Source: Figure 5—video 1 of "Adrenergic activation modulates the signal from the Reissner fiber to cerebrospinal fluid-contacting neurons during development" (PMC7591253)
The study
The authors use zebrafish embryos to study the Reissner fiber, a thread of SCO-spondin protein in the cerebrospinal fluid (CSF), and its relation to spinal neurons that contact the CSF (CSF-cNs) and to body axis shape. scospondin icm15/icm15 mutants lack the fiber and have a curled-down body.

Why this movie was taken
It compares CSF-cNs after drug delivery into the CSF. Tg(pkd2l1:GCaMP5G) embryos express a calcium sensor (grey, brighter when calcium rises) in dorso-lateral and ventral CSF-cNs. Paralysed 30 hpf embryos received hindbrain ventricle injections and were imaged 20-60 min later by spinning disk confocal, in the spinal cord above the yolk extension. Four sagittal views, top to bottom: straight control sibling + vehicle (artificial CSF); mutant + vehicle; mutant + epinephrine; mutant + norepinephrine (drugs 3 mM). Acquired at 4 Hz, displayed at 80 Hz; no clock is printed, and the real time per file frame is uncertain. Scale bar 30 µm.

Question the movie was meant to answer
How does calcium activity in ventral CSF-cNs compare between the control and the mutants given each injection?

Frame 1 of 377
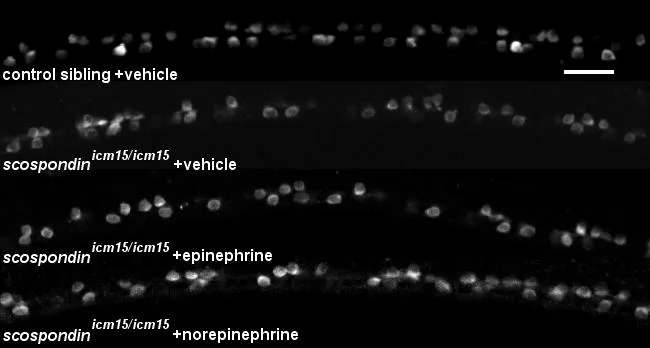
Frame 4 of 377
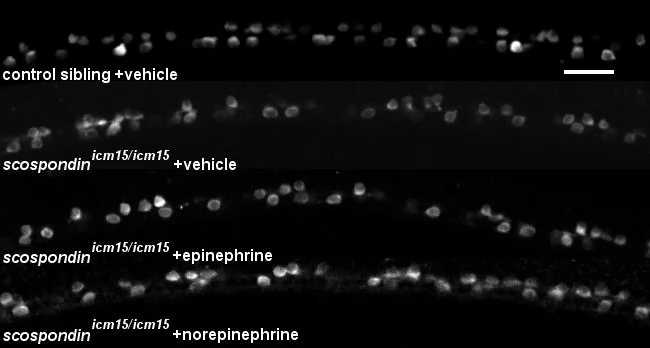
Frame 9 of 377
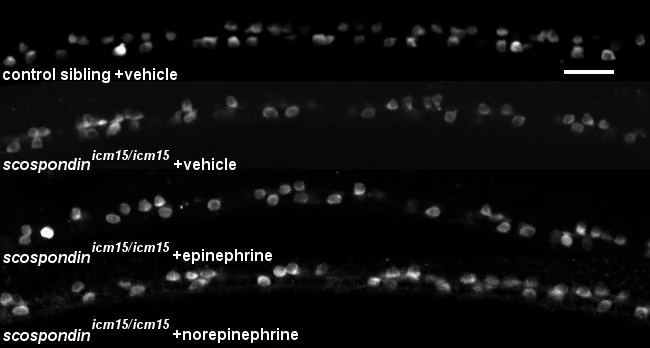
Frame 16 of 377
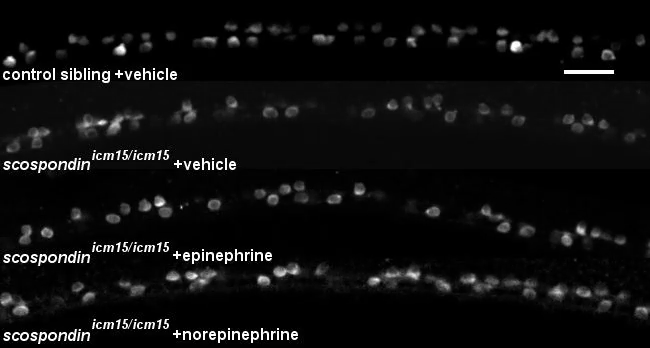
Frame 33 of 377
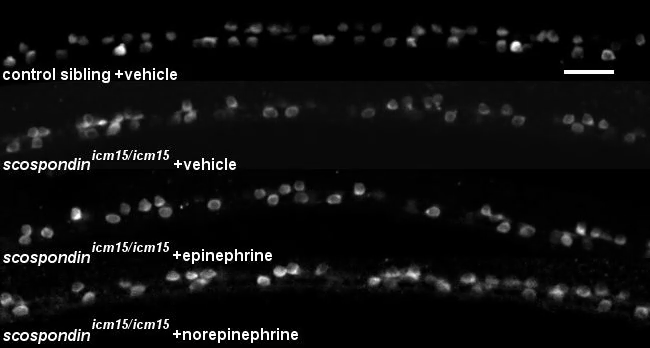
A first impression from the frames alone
Upper CSF-cNs fire repeatedly with epinephrine while the control upper row is nearly silent. The two most active cells in this embryo sit above lower-row partners and reach near or full saturation more than once (for example 4, 99–108, 119–122, 344, 362). In the control, upper cells show almost no transients. Restoring only the normal ventral pattern would not predict this. Inference: epinephrine may recruit dorso-lateral cells, loss of the fiber may change which cells are excitable, or ventral cells may be displaced upward in a tilted, curled cord.

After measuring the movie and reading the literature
Upper-row spinal neurons fire after epinephrine
In the one curled, fiberless zebrafish embryo shown after epinephrine, 3 of 13 upper-row fluid-contacting spinal neurons fired repeatedly, against 0 of 27 in two mutant embryos without drug, but whether the drug caused it, and whether all three are truly the normally quiet dorso-lateral type, is untested.

CSF-contacting neurons form two groups: ventral cells, spontaneously active in the embryo, and dorso-lateral cells, usually quiet. Mutants without the Reissner fiber lose much ventral activity, and the paper reports that injected epinephrine or norepinephrine restores it. Does epinephrine also wake the upper row?

Two tests the claim needs cannot be run here. There is one epinephrine embryo, without a before-drug recording, and no subtype marker. Cause and cell type are therefore untested.

What is seen is firm. In the epinephrine embryo 3 of 13 upper cells fire three or more times. This is 0 of 16 in the vehicle mutant, 0 of 21 in the control, 0 of 18 with norepinephrine, 0 of 11 in an uninjected mutant, and 1 of 30 in uninjected wild type and heterozygote. Two of the three are the most active of all 26 cells. Brightness matches the quoted frames, except that only one cell is active at 344 and 362. Each transient fills its own soma, lower partners do not follow, and drift is at most 0.1 pixel. The row as a whole is not raised: its median equals vehicle (p=0.39).

Cell type is inferred. At rest the sensor is brighter on the side facing the canal. The paper's fixed stack shows such caps pointing down in upper and up in ventral cells of a mutant, even where the cord is tilted. By this sign two of the three cells look dorso-lateral. The most active cell is neutral, which decides nothing because the cap depends on focal plane. The sign also separates rows poorly in the Figure 2 movie, where one high-lying active cell has ventral polarity.

Drug cause is weak. Repeated firing favours it (3/13 versus 0/27 undrugged mutant cells, p=0.03), but amplitude (p=0.07) and clearly polarised cells only (3/8 versus 1/17, p=0.08) do not reach significance, and cells from one embryo are not independent. The norepinephrine embryo has four active upper cells, mostly with one brief event, so the claim is not extended to it. Uninjected embryos contain active dorso-lateral outliers. Active cells cluster at one end of the epinephrine strip only (7/9 versus 3/17), which could reflect drug arrival or regional variation.

The paper plots only ventral cells after injection and dorso-lateral cells only without it. Searches found no other report. What remains is a small, real, single-embryo observation pointing to a comparison that the existing recordings could settle.

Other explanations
1) Spontaneous dorso-lateral outliers or embryo-to-embryo variation, about 0.4. For: Fig 2-supplement 1C,D plots a highly active minority of dorso-lateral cells without drug; an uninjected mutant upper cell reaches 1.45. Against: that cell fires once; 0/27 undrugged mutant upper cells fire 3 or more times.
2) Ventral cells lying high in a tilted cord, about 0.25 as the full account. For: #2 is neutral; an active, high-lying wild-type cell (x176 y40, -0.44) has ventral polarity; the ventral rows of the two sides sit at different heights in the stack. Against: #4 and #1 are polarised downward, and in the stack in-focus ventral caps point up even in the tilted mutant.
3) Loss of the fiber alone makes upper cells excitable, <0.05: vehicle mutant 1/16, and the paper finds no genotype effect.
4) Bleed-through, drift or display scaling, <0.03.

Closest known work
Nearest: PMC7591253 (opened; the source). Same embryos and drugs; it reports restored ventral activity. Left as new: repeated firing in 3/13 upper cells of one epinephrine embryo, a comparison it does not plot. PMC6143598 (opened in parts): spontaneous ventral CSF-cN activity needs Pkd2l1; no adrenergic drug in the passages read. PMC5428266 (opened in parts): the two subtypes and their markers; no adrenergic test in the passages read. PMC13105053 (opened in parts): chemoreceptors by subtype; the adrenergic keywords matched only a reference title. PMC7240301 and PMC9836392: abstracts only. Seven searches found no report of adrenergic recruitment of dorso-lateral CSF-cNs; only openly licensed papers were searchable.

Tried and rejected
Automatic cell detection merged neighbours and caught label text, and an automatic run gave no useful row/polarity relation; hand-marked cells replaced both. Rejected: a raised upper row (median unchanged); bleed-through and drift; pooling both monoamines as support (8/31 versus 2/27, p=0.09; norepinephrine events are mostly single, 0/18 repeated). Measurements against the reading: amplitude p=0.07, polarity-restricted p=0.08, neutral polarity of the most active cell, weak polarity separation in Fig 2 video 1, active upper cells in uninjected embryos. Fisher p=0.015 versus control not relied on. Real time per frame could not be fixed, so no rates are given.

